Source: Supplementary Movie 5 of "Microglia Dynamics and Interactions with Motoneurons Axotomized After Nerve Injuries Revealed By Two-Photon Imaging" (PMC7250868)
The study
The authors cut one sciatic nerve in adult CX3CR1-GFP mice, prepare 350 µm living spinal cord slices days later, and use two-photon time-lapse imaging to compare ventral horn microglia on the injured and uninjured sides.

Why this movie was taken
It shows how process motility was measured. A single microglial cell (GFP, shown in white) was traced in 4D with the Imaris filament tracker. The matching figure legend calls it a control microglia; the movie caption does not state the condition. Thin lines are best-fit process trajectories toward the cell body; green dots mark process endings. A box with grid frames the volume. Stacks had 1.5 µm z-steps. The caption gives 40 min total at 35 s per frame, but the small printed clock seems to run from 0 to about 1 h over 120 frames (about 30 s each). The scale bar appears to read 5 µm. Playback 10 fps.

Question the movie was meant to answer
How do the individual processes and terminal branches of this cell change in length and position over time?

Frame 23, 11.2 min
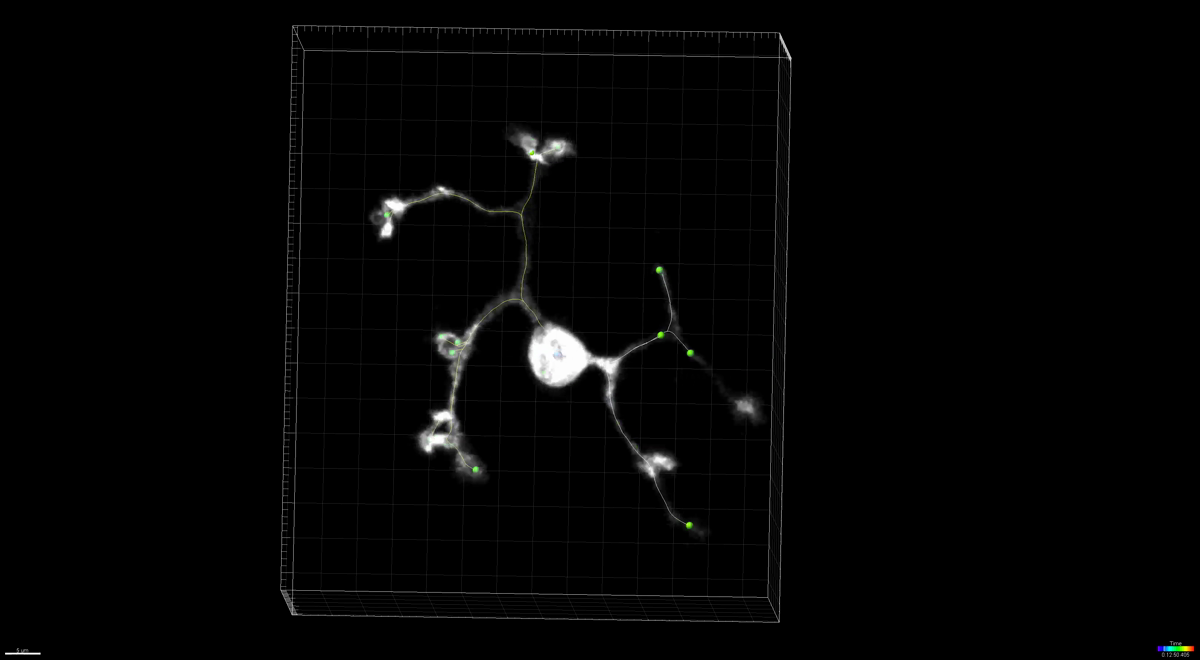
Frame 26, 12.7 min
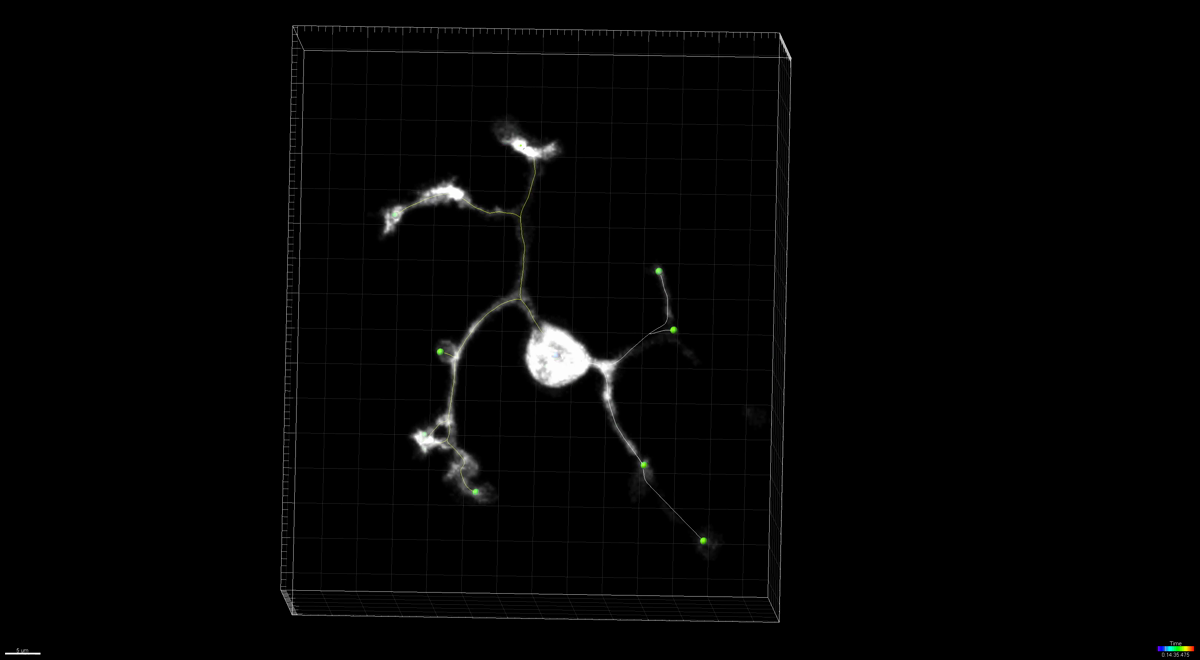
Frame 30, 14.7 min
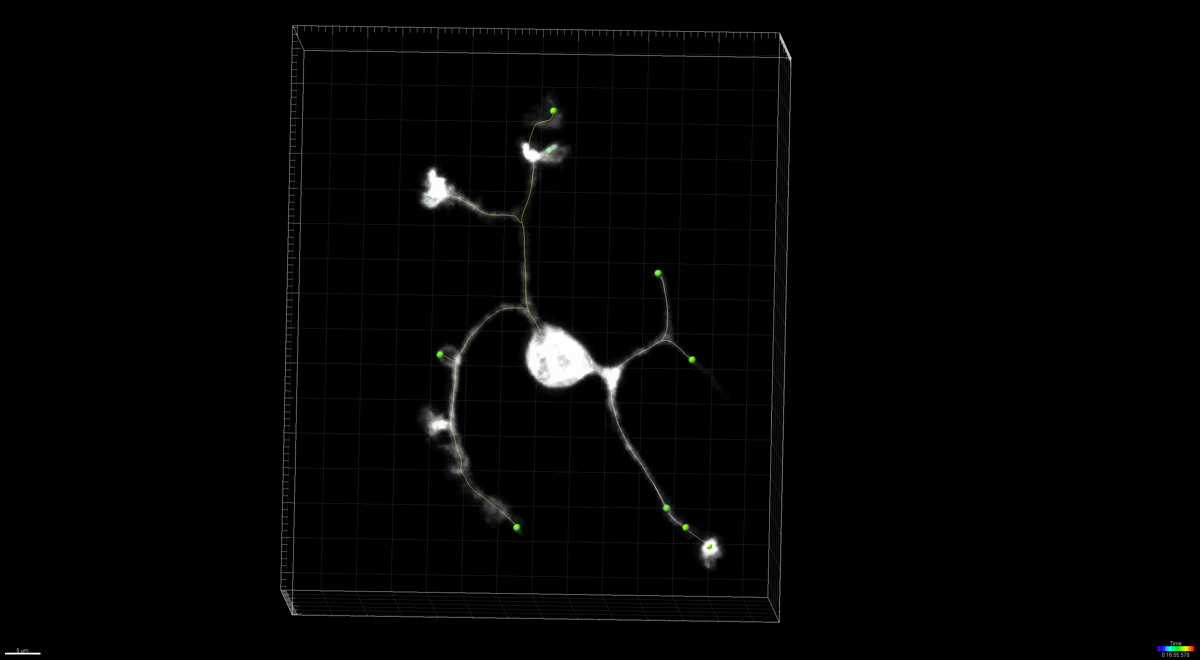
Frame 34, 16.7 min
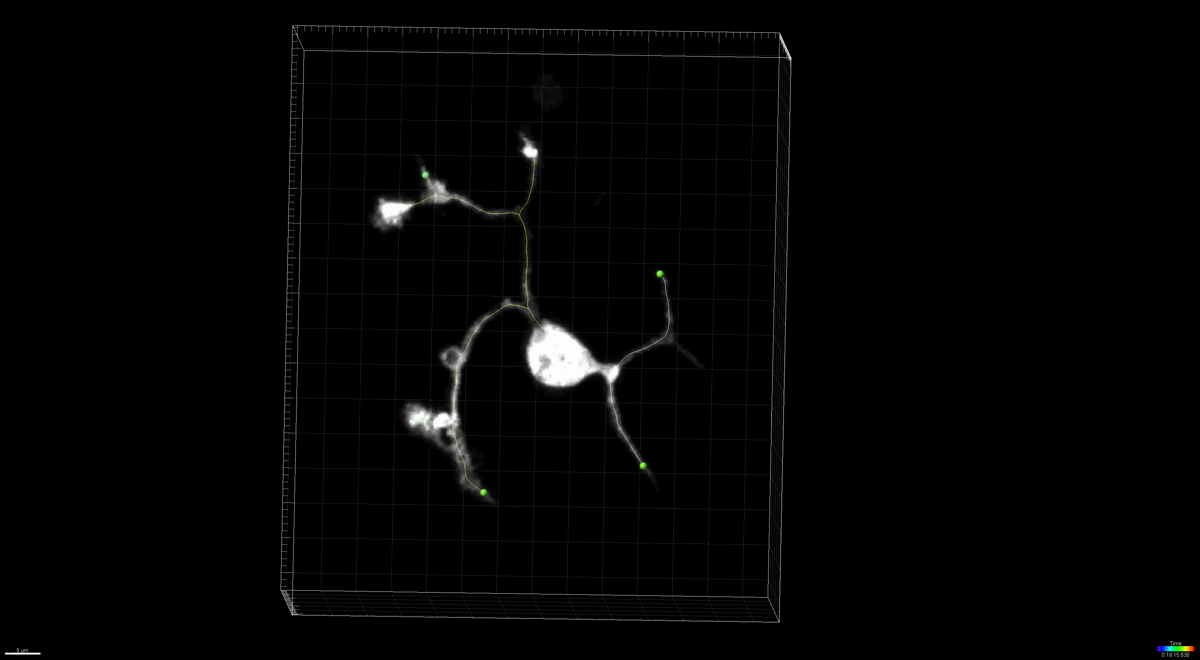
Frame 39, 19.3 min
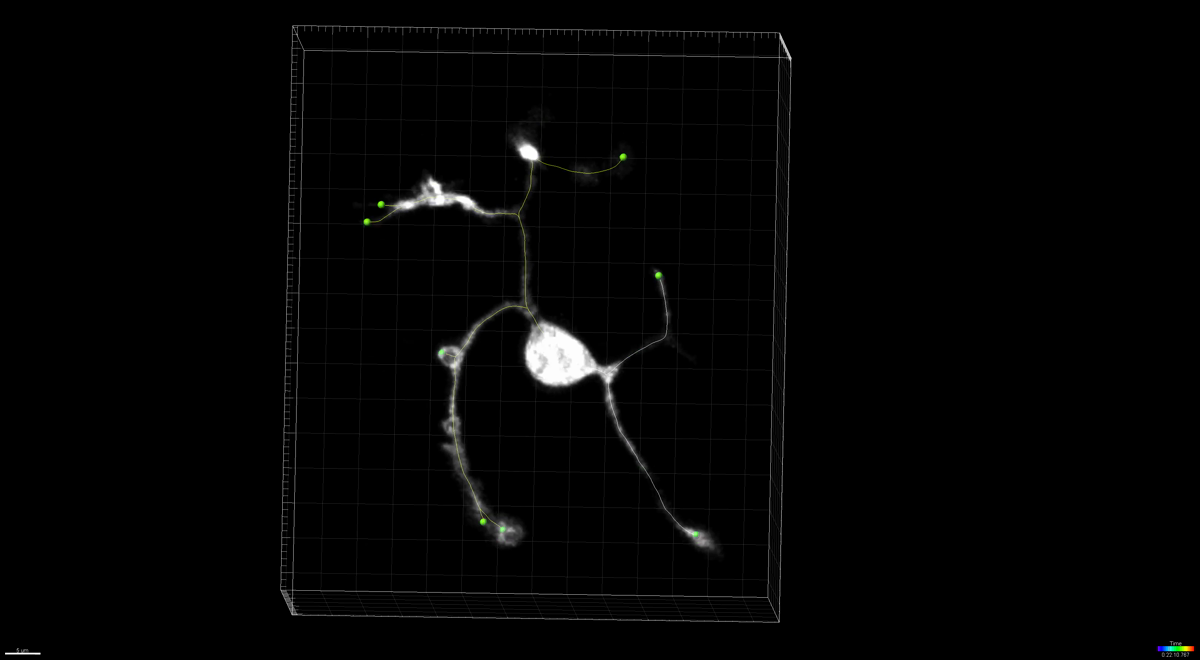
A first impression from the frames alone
A withdrawn arm appears to regrow along its old route, with the same elbow and nearly the same tip site. Seen: from about frame 18 to 65 the upper arm leaves the soma, reaches an elbow and turns to a tip, with a faint spur continuing past the elbow. The arm is barely visible near frame 69. A traced arm then passes through the same elbow from frame 72 and forks there around frames 89-96. The arm shortens to a bulbed stub by frame 106. At frames 116-120 it is traced again with an elbow within about 1 µm, and a tip within about 1-2 µm, of those half an hour earlier, and again has a second limb beyond the elbow. The notes treat this only as renewed protrusion from the same base. Inference: the process may follow a fixed track in the tissue (neurite, matrix or vessel wall), or a very thin tether may persist after apparent withdrawal and refill. A tether would also explain trace jumps of 7-14 µm in one step. Caution: outer-limb GFP is faint at the end, and it is unknown whether tracing was independent in each frame.

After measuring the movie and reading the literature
Microglial arm shrinks, then reappears along its route
In one spinal-cord microglial cell, one arm shrank to a stub for about five minutes and then reappeared through the same bend to near its old end point, but the movie hides faint threads, so it cannot tell true regrowth from refilling of a thin strand that never left.

What cannot be decided comes first. Whether the arm truly withdrew, and why it took the same route, needs raw stacks at higher gain and labelled tissue. Neither is available, so thread and track are both untested.

What is seen is one full event, in one arm of one cell. The arm leaves the soma, bends at an elbow and climbs to a tip that holds nearly still through frames 23-67. Later it draws in from 15 µm to a 3.6 µm stub, stays short for about five minutes, and extends again. GFP measured with the trace lines removed returns through the elbow and lies 0.7-0.8 µm from the old tip site in frames 118-120. The soma does not drift. Late and early GFP overlap by 0.74, against rotated medians of 0.12-0.18.

Several measurements narrow this. Frame 69, taken as an earlier disappearance, is a one-frame drop-out. The upper limb was lost and regained twice, and its tip matched only in the second; in the first it came no nearer than 2.9 µm and was 7.3 µm off at frame 99, with overlap 0.42. In the last frames the tip is still climbing, so it may not have stopped at the old site. Other arms are mixed: one lower arm overlaps 0.55 and 0.45 between successive episodes but 0.20 between first and last, and another fits better after a 12° turn. The rotation peaks are broad. None of three other movies shows a clear full repeat; one arm in Movie 3 does so partly, by eye. A pixel-return ratio was inconsistent.

On cause, the display is the limit. At frame 71 a bulb stands 16 µm from the rest of the visible cell with no signal in the tested gap. A thin thread along the withdrawn arm could be hidden in the same way, so the blank route in frames 106-110 proves nothing. The bulb may also have arrived from another depth. The intermediate lengths during shortening and return fit true retraction and extension. I put a hidden thin arm at about 40% and true withdrawal with re-extension at about 32%.

The source paper plots length and rates for such cells (Fig. 4) and does not compare successive paths in the passages and figures read. The nearest other paper I opened describes contacts that reappear in reactive microglia, not a reused route. This is a small new case of a familiar behaviour: microglial arms extend and retract again and again.

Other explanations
1. True withdrawal and re-extension, perhaps along a fixed structure: about 32%. For: gradual withdrawal and return, same elbow. Against: no structure is labelled; the f89-103 return overshoots by up to 7.3 µm.

2. Local geometry or chance, with one arm picked among several: about 15%. For: rotation peaks are broad (half-overlap widths 21-57°, up to 69° for the upper arm); other arms are mixed (lower-middle 0.55, 0.45 and 0.20 across three pairs, the last best at +12°; lower-right best at -12°, 0.85 against 0.62 unrotated; upper 0.71 against 0.73 at +12° with median 0.42; left-lower 0.84 against 0.85); the tip may still be moving at the end. Against: elbow and upper limb together overlap best within 3° of no rotation.

3. The arm leaves and re-enters the imaged or masked volume: about 10%. Not testable in a projection. Against: it shortens progressively towards the soma.

4. Trace reuse or rendering: about 3%. Tracing was manual and may not have been blind, but GFP alone repeats the result.

Photodamage: the authors report that longer imaging and stronger laser power shrink processes. It could aid late shortening in this 69-min movie; it does not explain the return.

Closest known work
Nearest paper opened besides the source: PMC12782555 (passages opened). Same: microglia in slices whose contacts with neurons appear, disappear and reappear. Differs: reactive cells in prion disease, whole-cell contacts, no reuse of a process route. Left as new: one arm returning through the same elbow after loss of its visible volume. 
PMC7250868 (source, passages opened): same cell, extension and retraction; no comparison of successive paths. 
Seen only as search results, not opened: PMC2970556, PMC3654203, PMC4717304 (transient or periodic synapse contacts) and PMC5783715 (constant extension and retraction). 
From memory, not found in the searches: thin cAMP-regulated filopodia and somatic junctions; leads, not tests.

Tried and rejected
Frame 69 as a withdrawal: one-frame drop-out. 
Soma drift: rejected. Trace-only match: rejected. 
Residual thread at f105-111: zero signal, but the control gap at f71 also reads zero, so uninformative. 
Pixel-return ratio in four movies: inconsistent, no general claim. 
First background estimate removed static soma; replaced before the overlap tests. Some detached pieces (106 of 120 frames) and the 'connected reach' series are affected by the filter that breaks thin shafts, so neither is used as evidence.

